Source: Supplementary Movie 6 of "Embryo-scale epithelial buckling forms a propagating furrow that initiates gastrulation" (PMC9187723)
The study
The authors combine 3D computer modelling, laser manipulation and whole-embryo light-sheet imaging of living Drosophila embryos to ask which forces shape the ventral tissue (the prospective mesoderm) at the start of gastrulation.

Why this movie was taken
It shows a slam- dunk- mutant embryo, in which cellularization is impaired: the apical membrane fails to ingress to form lateral and basal cell sides, so the embryo is acellular. It can be compared with a similar wild-type movie. The grey signal is probably Sqh-GFP (myosin II regulatory light chain), the marker listed for acellular cross-sections; the movie legend does not name it. Top: digital section along the sagittal plane. Bottom: nine digital cross-sections at different anterior-posterior positions (methods give 50 µm spacing for such sections). Orientation is not labelled. Imaging was by multi-view light sheet. The clock is in minutes, from -18.90 to 8.55, over 62 frames (about 27 s apart). Scale bar 100 µm.

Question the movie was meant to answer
In an embryo without separate cells, does the shape of the surface change over this period, and if so where and when along the anterior-posterior axis?

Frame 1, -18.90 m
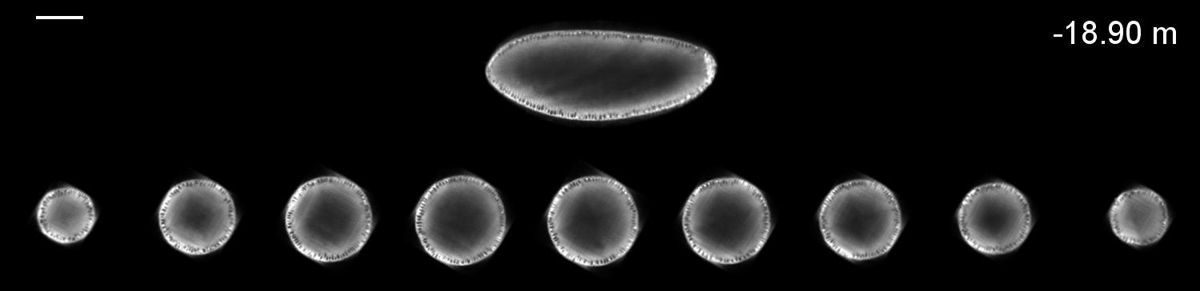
This Drosophila embryo is one large syncytium at about the time it would normally divide into cells: a single layer of nuclei sits in cortical cytoplasm around a central yolk. In wild type, membrane grows inward between the nuclei, with myosin II at its leading edge, and encloses about 6,000 cells. Twist and Snail then drive Rho-dependent apical myosin contraction in the ventral mesoderm, which folds inward. Without Slam and Dunk, which support furrow ingression and its myosin, lateral and basal cell sides fail to form. The mutant therefore asks whether a contractile surface can reshape the embryo without cell walls to transmit or resist force.

At this point the embryo appears not to have begun gastrulation. Its outline is a smooth ellipsoid and all nine cross-sections are nearly round, with no groove. Small dark gaps in the bright periphery are probably nuclei excluding the presumed Sqh-GFP, and the dim interior is yolk. I see no continuous myosin front below the nuclei, though this resolution could hide short furrows. No region of the surface clearly stands out as a ventral myosin band. The more curved long side is probably ventral, and the brighter end with a cap-like thickening may be posterior, where pole cells form; both are guesses from shape.

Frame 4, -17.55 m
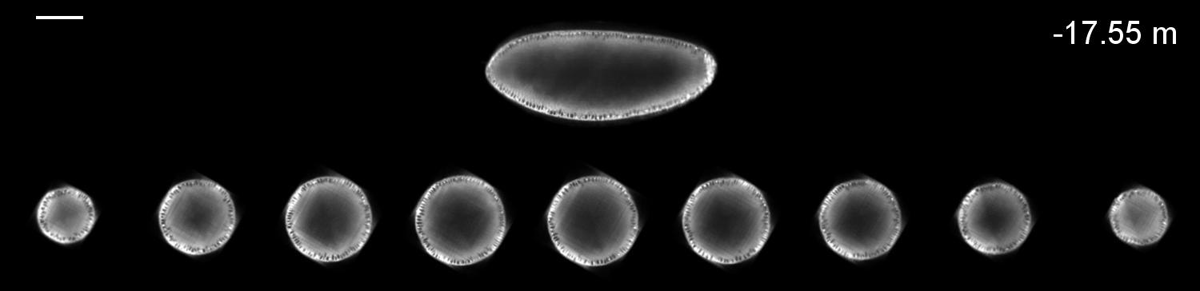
The syncytium holds its shape over these 81 seconds: the sagittal outline keeps the same ellipsoid, all nine cross-sections stay nearly round, and no stretch of surface flattens or indents. The presumed myosin signal also gains no brighter band on one side, so there is no sign yet of the contractile ventral domain that would break the symmetry around the circumference.

The nuclei, if that is what the dark gaps are, remain in a single row close under the surface, so the cortical cytoskeleton is probably still anchoring them although cell sides are failing to form. No bright myosin line separates from the surface and moves toward the yolk. That fits a block in furrow ingression but does not prove it, because early ingression is slow even in wild type and little movement would be expected in so short a time. This interval therefore serves as a stable baseline for later shape change.

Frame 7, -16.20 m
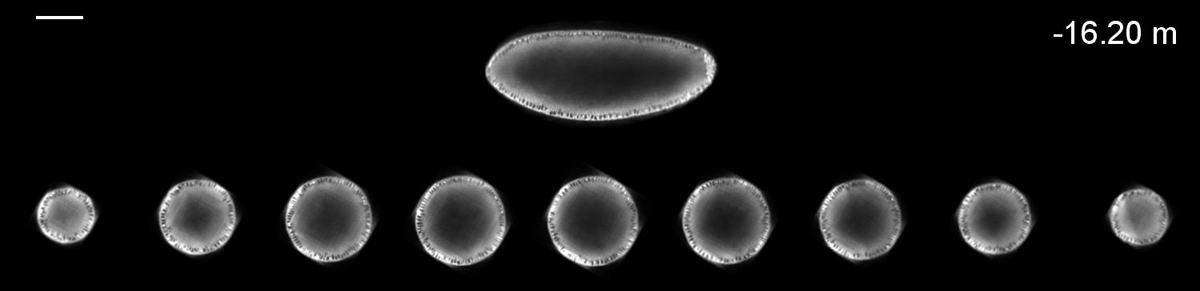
The syncytium still shows no shape change: across these 81 seconds the sagittal outline and all nine cross-sections keep their contours, and no side gains a lasting band of presumed myosin. Whatever tension the cortex carries therefore appears balanced around the circumference, with no local contraction strong enough to bend the surface.

The cortical layer does retain order without complete cells. The dark gaps that are probably nuclei sit in one row, and many are longer along the inside-outside axis than along the surface. In wild-type embryos, microtubules running inward from apical centrosomes surround and elongate the nuclei during cellularization, so that scaffold may be working here even though membrane ingression is impaired. The gaps do not measurably lengthen or sink during this interval, and no bright front advances beneath them. This remains consistent with the ingression block, but slow or shallow furrows could still escape detection.

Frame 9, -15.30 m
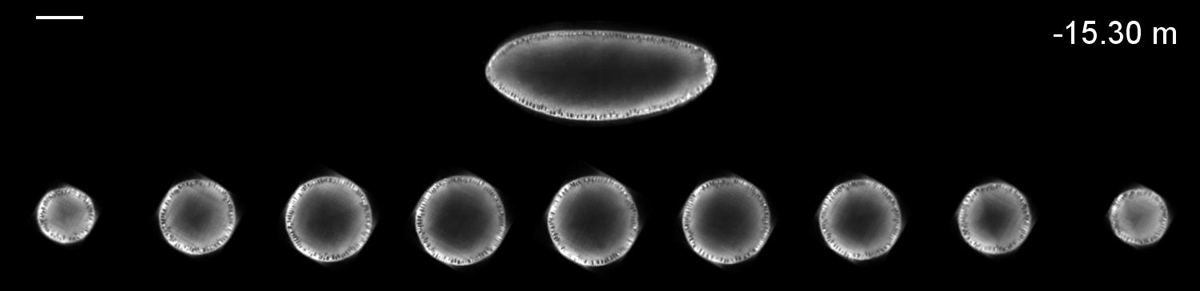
The syncytium is still mechanically quiet: over these 54 seconds the sagittal outline and all nine cross-sections keep their contours, so no part of the surface has begun to flatten or fold at any anterior-posterior position. Some arcs of the cortex are brighter, but they were already there at the start of the interval and lie on several sides of the circumference. They are better explained by uneven sharpness between the combined light-sheet views than by a ventral myosin domain switching on.

The presumed nuclei stay in one row at a steady depth, and individual gaps vary in sharpness without a consistent trend in length. Their stable spacing from the surface suggests that the cortical cytoplasm is neither flowing noticeably along the surface nor thickening. No bright front has moved inward beneath them. After 3.6 minutes of recording this still fits impaired ingression, but a slow early furrow could advance too little to resolve here.

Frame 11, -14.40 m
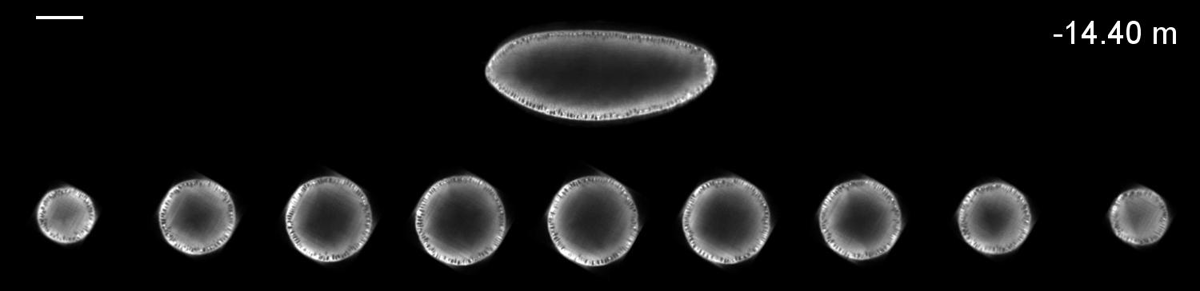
The syncytium remains in mechanical balance: over these 54 seconds the sagittal outline and all nine cross-sections keep their contours, so any cortical tension is still not uneven enough to flatten or indent the surface at any anterior-posterior position. The brightest arc of cortex, on one flank of a section toward one end, was already present and does not spread or draw the surface inward, so it gives no evidence of a newly contractile domain.

The presumed nuclei also stay in one row at the same depth, many still elongated inward, with no bright front advancing below them. The dim core changes slightly in shade and outline in some sections, but without a steady inward or sideways displacement of the cortex. This could be small yolk movements or differences in how the views combine, and does not show cytoplasmic flow. The baseline now spans 4.5 minutes.

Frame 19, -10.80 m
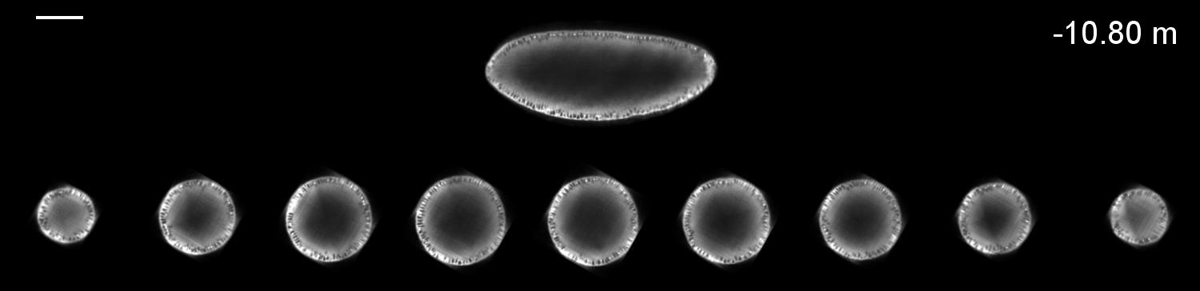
The syncytium still keeps its shape: over these 3.6 minutes the sagittal outline and all nine cross-sections hold their contours, extending the baseline to 8.1 minutes. No surface domain shows a sustained rise in presumed myosin, so there is still no sign of contraction strong enough to flatten or indent the cortex.

The cortical layer looks slightly less regular on the more curved, probably ventral, side. The row of presumed nuclei is interrupted by small bright patches in the later frames, and some neighbouring nuclei look a little longer. Without lateral membranes to partition them, nuclei may be spacing unevenly or leaving the imaging plane; the change is too small to choose.

No continuous bright front appears beneath the nuclei. If clock zero marks gastrulation onset, which is a guess, wild-type furrows would be well advanced by now, making this absence stronger evidence for blocked ingression than in the earlier, shorter intervals.

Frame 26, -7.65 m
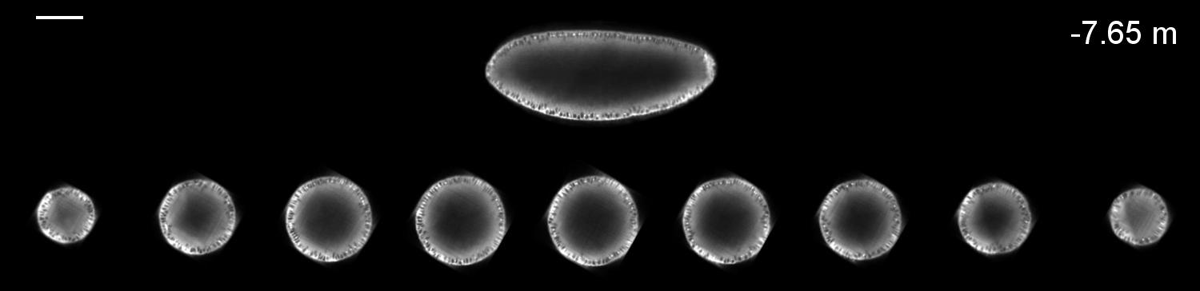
The syncytium still holds its shape over these 3.2 minutes: the sagittal outline and all nine cross-sections keep their contours, so the quiet period now spans 11.3 minutes. No stretch of cortex brightens steadily, so neither a ventral domain of presumed myosin nor a local imbalance of tension is detectable yet.

The less regular row of presumed nuclei on the more curved, probably ventral, side persists. Some gaps there lie at slightly different depths with bright cytoplasm between them, while the opposite side keeps a thinner, more even row. Because this lasts across successive frames, it is probably more than flicker. Without lateral membranes, neighbouring nuclei may slip past one another, but uneven sharpness between views could exaggerate the difference. The nuclei do not sink together into the yolk, so there is no sign of bulk inward flow of cytoplasm. No continuous bright front appears below them, which further supports blocked ingression.

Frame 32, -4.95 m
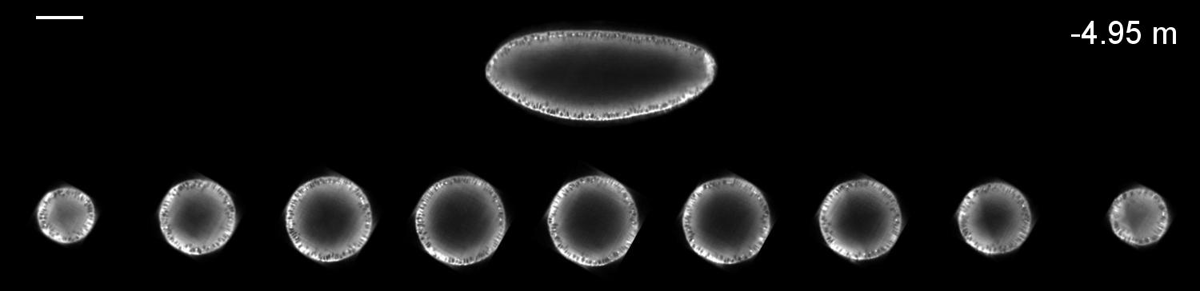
The syncytium now starts to load its more curved, probably ventral, surface with presumed myosin. Over these 2.7 minutes the outer rim along the middle of this side brightens steadily by about a tenth and becomes a continuous line, while the opposite side does not brighten. Because the gain is one-sided and sustained, it is more likely early cortical recruitment than flicker, and fits Twist/Snail-dependent Rho activation getting under way before the clock's zero. The shape does not respond: the sagittal outline and all nine cross-sections keep their contours, so the extra tension is still balanced by internal pressure and by the rest of the cortex after about 14 minutes.

The presumed nuclei stay in a single file as narrow gaps pointing inward in a section nearer the middle, probably still held and elongated by the cortical cytoskeleton. Isolated bright dots sit between them, most clearly on the dorsal side. In slam dunk embryos the myosin network breaks into discrete foci (PMC4958320), and these dots are probably such remnants. No continuous line advances beneath the nuclei, where the diffuse signal simply fades toward the yolk, which continues to fit blocked furrow ingression.

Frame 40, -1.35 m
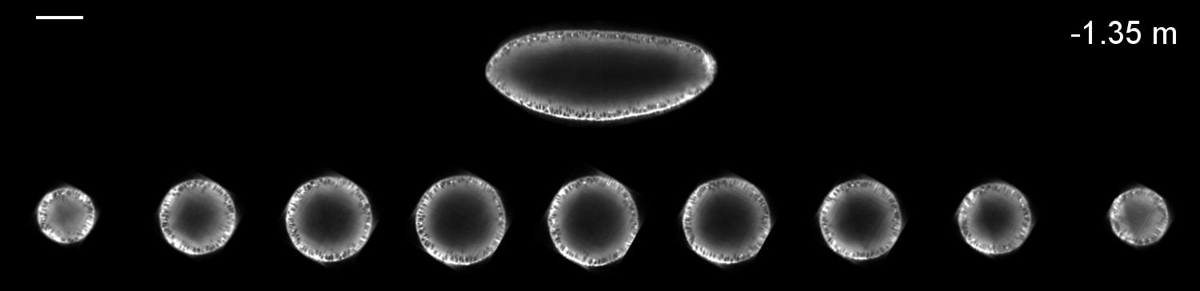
The syncytium keeps building a myosin-rich surface on its more curved, probably ventral, side without yet bending it. The continuous bright rim there gains a little more presumed myosin over these 3.6 minutes while the opposite side stays unchanged, extending the rise seen in the previous interval. The sagittal outline along the ventral side and all nine cross-sections still keep their contours after 17.5 minutes, so recruitment leads shape change by several minutes.

The cytoplasm beneath may be the first to respond. Under the bright rim the presumed nuclei lie about 2 µm deeper on average than at the start of the interval, while on the dorsal side they hold their depth. The shift is small, but it is what a contracting surface pushing viscous cytoplasm inward would begin to produce.

The cortical layer is also losing some of its order. In a section toward one end, the presumed nuclei along one flank form an uneven, partly staggered row, resembling the irregularity noted earlier on the more curved side. Without lateral membranes, nuclei may crowd and slip past one another, although some are probably just crossing the section plane. The bright dots between nuclei remain scattered and join into no continuous front.

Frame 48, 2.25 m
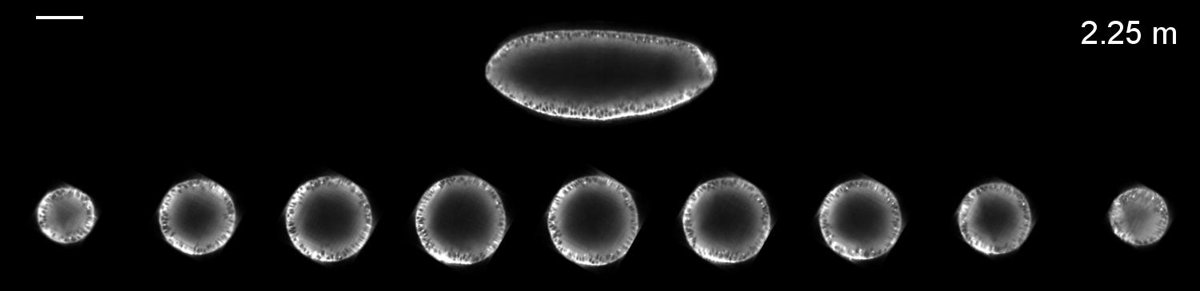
The syncytium's ventral cortex is now contractile enough to move the material beneath it. The presumed myosin rim along the middle of the probably ventral side keeps brightening and thickening, as expected if Twist/Snail-dependent Rho activation recruits apical myosin without complete cell sides. Under it the presumed nuclei sink from about 13 to 18 µm below the surface and spread into a deeper, looser layer, while nuclei on the dorsal side stay put. This is probably cytoplasm displaced inward by the contracting surface; in wild type, cell lengthening at this stage is described as a viscous response of the tissue interior to apical constriction (PMC8896829). The mid-ventral outline itself only just begins to lift at the end of the interval, by less than 1 µm, and the cross-sections show no groove.

The capped end changes shape first. The cap is probably the pole cells, which would make this end posterior. From about -0.9 min, and strongly by 0.45 min, presumed myosin brightens into an oblique streak along the cortex on the dorsal side of and beneath the cap, and the outline beside it draws in by about 3 µm to form a notch. This is probably the posterior endoderm primordium: other acellular embryos gather myosin beside the pole cells and first form a flattened plate there (PMC4636290).

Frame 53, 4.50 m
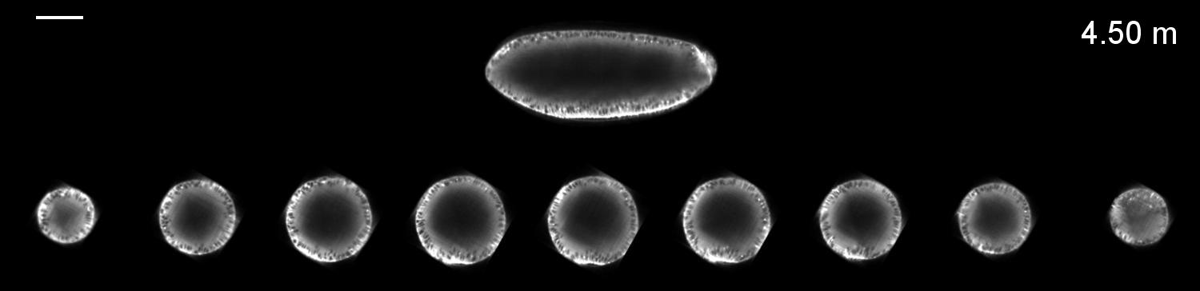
The syncytium's mid-ventral surface now gives way. Along about 100 µm of the embryo's middle, the sagittal outline lifts inward by roughly 4 µm in these 2.3 minutes and its curve flattens toward a straight line, while the outline nearer both ends holds still. The surface parts from a faint line that stays behind, probably the eggshell. In the central cross-section the ventral midline turns slightly concave from about 4 min; its neighbours flatten. The contracting surface is therefore bending the embryo in the middle first, although no cell sides are available to fold.

Beneath the thickening myosin-rich rim, presumed nuclei and bright cytoplasm keep moving inward, to more than 20 µm below the mid-ventral surface, in a few central sections only. This continues the inward displacement seen earlier and shows that the response is a broad push of cytoplasm, not a tight furrow.

At the probably posterior end, the myosin streak beside the pole-cell cap persists, and in the endmost cross-section the granular layer on the dorsal side reaches farther toward the centre, which fits continued contraction of the posterior endoderm primordium, although cortex tilting into this fixed section could look similar. A patch of cortex on the dorsal side near the opposite pole also brightens, with no clear change in outline; its identity is uncertain.

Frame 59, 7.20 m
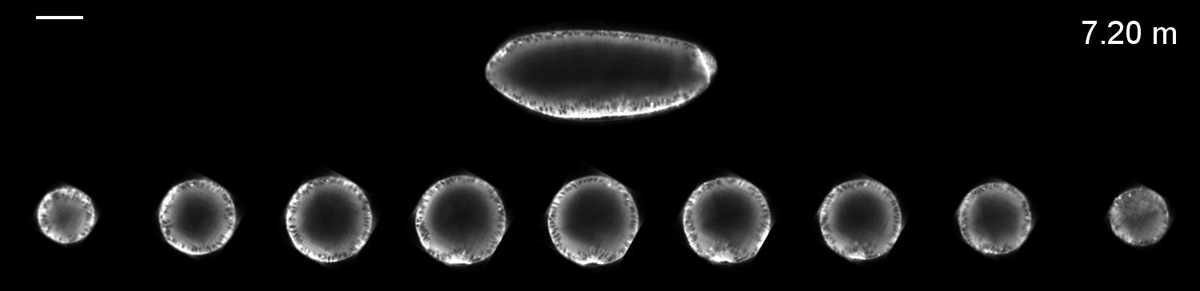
The syncytium's ventral surface finishes most of its inward movement in this interval. The mid-ventral outline rises from about 4 to 6 µm inward of its starting position, with most of that gain by 5.9 min, and then slows. The long ventral profile there is now almost straight. In the central cross-section the concavity noted earlier deepens a little into a persistent midline dent, one neighbouring section is dented briefly around 6 to 6.8 min, and sections toward both ends stay round. Presumed myosin gathers into short, bright midline patches in about four central sections. Contractile cortex can therefore bend the surface without complete cell sides, but no deep furrow forms; without lateral membranes it probably lacks the cell-shape coupling that helps turn apical tension into folding.

Under the patches, presumed nuclei and bright cytoplasm fan inward and lie up to about 27 µm deep, while dorsal nuclei stay near the surface. The straight facet on one flank of a central section barely changes and is probably a view-fusion edge.

At the probably posterior end, the myosin streak straightens, turns steeper and extends beneath the pole-cell cap, and the surface just ventral to the cap draws in by a few micrometres while the cap itself stays in place. This looks like a contracting plate that flattens the pole, as reported for other acellular embryos (PMC4636290), more than a completed infolding.

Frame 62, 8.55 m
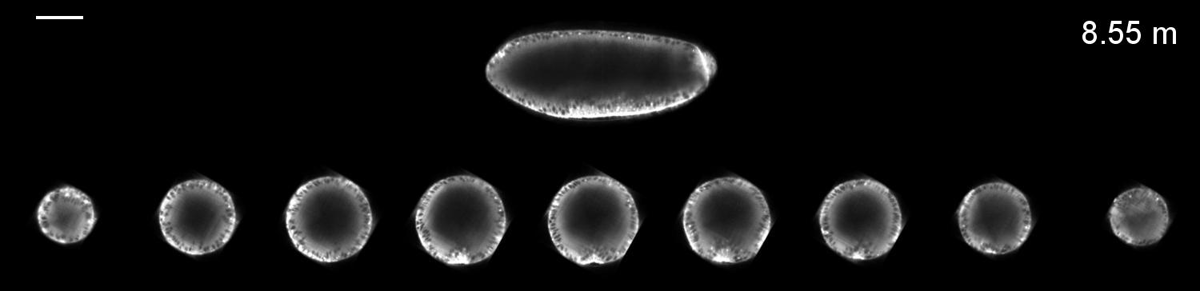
The syncytium keeps its mid-embryo ventral indentation but does not turn it into a deep furrow by the end of the recording. The mid-ventral outline stays about 6 µm inward of its starting position without moving further, while in the central cross-section the midline notch sharpens slightly, to about 4 µm deep. Presumed myosin in the neighbouring sections draws into more compact midline patches, and sections toward both ends remain round. The contractile cortex is therefore probably still shortening around the circumference.

Over the whole movie, presumed myosin rises on the ventral side from about -7 min, the nuclei beneath begin to sink before zero, and the surface yields from about 2 min, mostly between 2.7 and 5.9 min. Complete cell sides are thus not needed to start an indentation, though they may be needed to deepen it; in the companion wild-type movie the central notch appears at a similar clock time but becomes a narrow, deeper cleft by 7 to 9 min. Because the long ventral profile straightens where the dent forms, tension along a curved ventral band may pull its middle inward, like a cable straightening. Stronger local myosin could also explain the central position.

The myosin streak beneath the posterior cap persists, with the surface beside the cap drawing in only slightly more.

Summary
This Drosophila embryo is a syncytium whose nuclei lie in cortical cytoplasm around yolk. Without Slam and Dunk, furrows fail to divide this layer into cells: presumed myosin appears as scattered dots between the nuclei, as in other slam dunk embryos (PMC4958320), and no continuous front advances beneath them. Until about -7 min the cortex is mechanically quiet. The probably ventral rim then gains presumed myosin steadily while the dorsal side does not; in wild type, Twist and Snail drive such contractility. Mid-ventral nuclei and cytoplasm start to sink before clock zero and move from about 10 to nearly 30 µm below the surface by the end, while dorsal nuclei stay put. From about -0.9 min a myosin streak and notch form beside the probable pole cells and grow into a flattened posterior plate. From about 2 min the mid-ventral surface lifts inward, about 4 µm by 4.5 min and about 6 µm by 5.9 min, over roughly 100 µm of length, and the central section gains a dent about 4 µm deep. Contractile cortex can thus move cytoplasm and begin bending the surface without complete cell sides. A ventral band shortening along the curved embryo could pull its middle inward, but this mechanism is a guess. No deep furrow forms before the recording ends.

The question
Yes, the surface changes shape, late and locally. The ventral contours hold through about 1.8 min. The middle of the ventral side then flattens along the long axis, mostly between 2.7 and 5.9 min, and the central cross-section turns concave from about 4 min; its two neighbours flatten, one with a brief dent, while sections toward both ends show no ventral dent. Separately, the probably posterior end becomes notched on the dorsal side of the pole cells from just before zero, and the surface beside them flattens after about 5 min. The movie answers where and when fairly clearly. The limits are that the changes are only a few micrometres, orientation is inferred, this is one embryo, and recording stops before the final depth is known. In the companion wild-type movie the notch starts at a similar clock time but becomes much deeper by 7 to 9 min.

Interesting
First, the nuclei sink far more than the surface does, about 18 µm against 6 µm, and start earlier. The contracting surface probably pushes viscous cytoplasm inward, as proposed for wild-type cell lengthening (PMC8896829), so this transport does not need cell sides. I am confident of the inward shift but less so of its cause, because the thickening bright rim may hide shallow nuclei. Tracking labelled nuclei and cytoplasmic beads in 3D would test it.

Second, the posterior plate indents before the ventral surface, although ventral myosin rises first. Other acellular embryos also gather myosin and flatten beside the pole cells (PMC4636290). Confidence is high for the flattening and moderate for its identity as posterior endoderm. Removing Fog or Torso signalling should abolish it.

Third, presumed myosin condenses from a ventral rim into compact midline patches. Cortical flow is plausible, since myosin flows toward the ventral mesoderm were tracked in other acellular embryos (PMC4636290), but local recruitment could look the same here. Confidence is moderate for condensation, low for flow. Photobleached cortical marks would distinguish these.

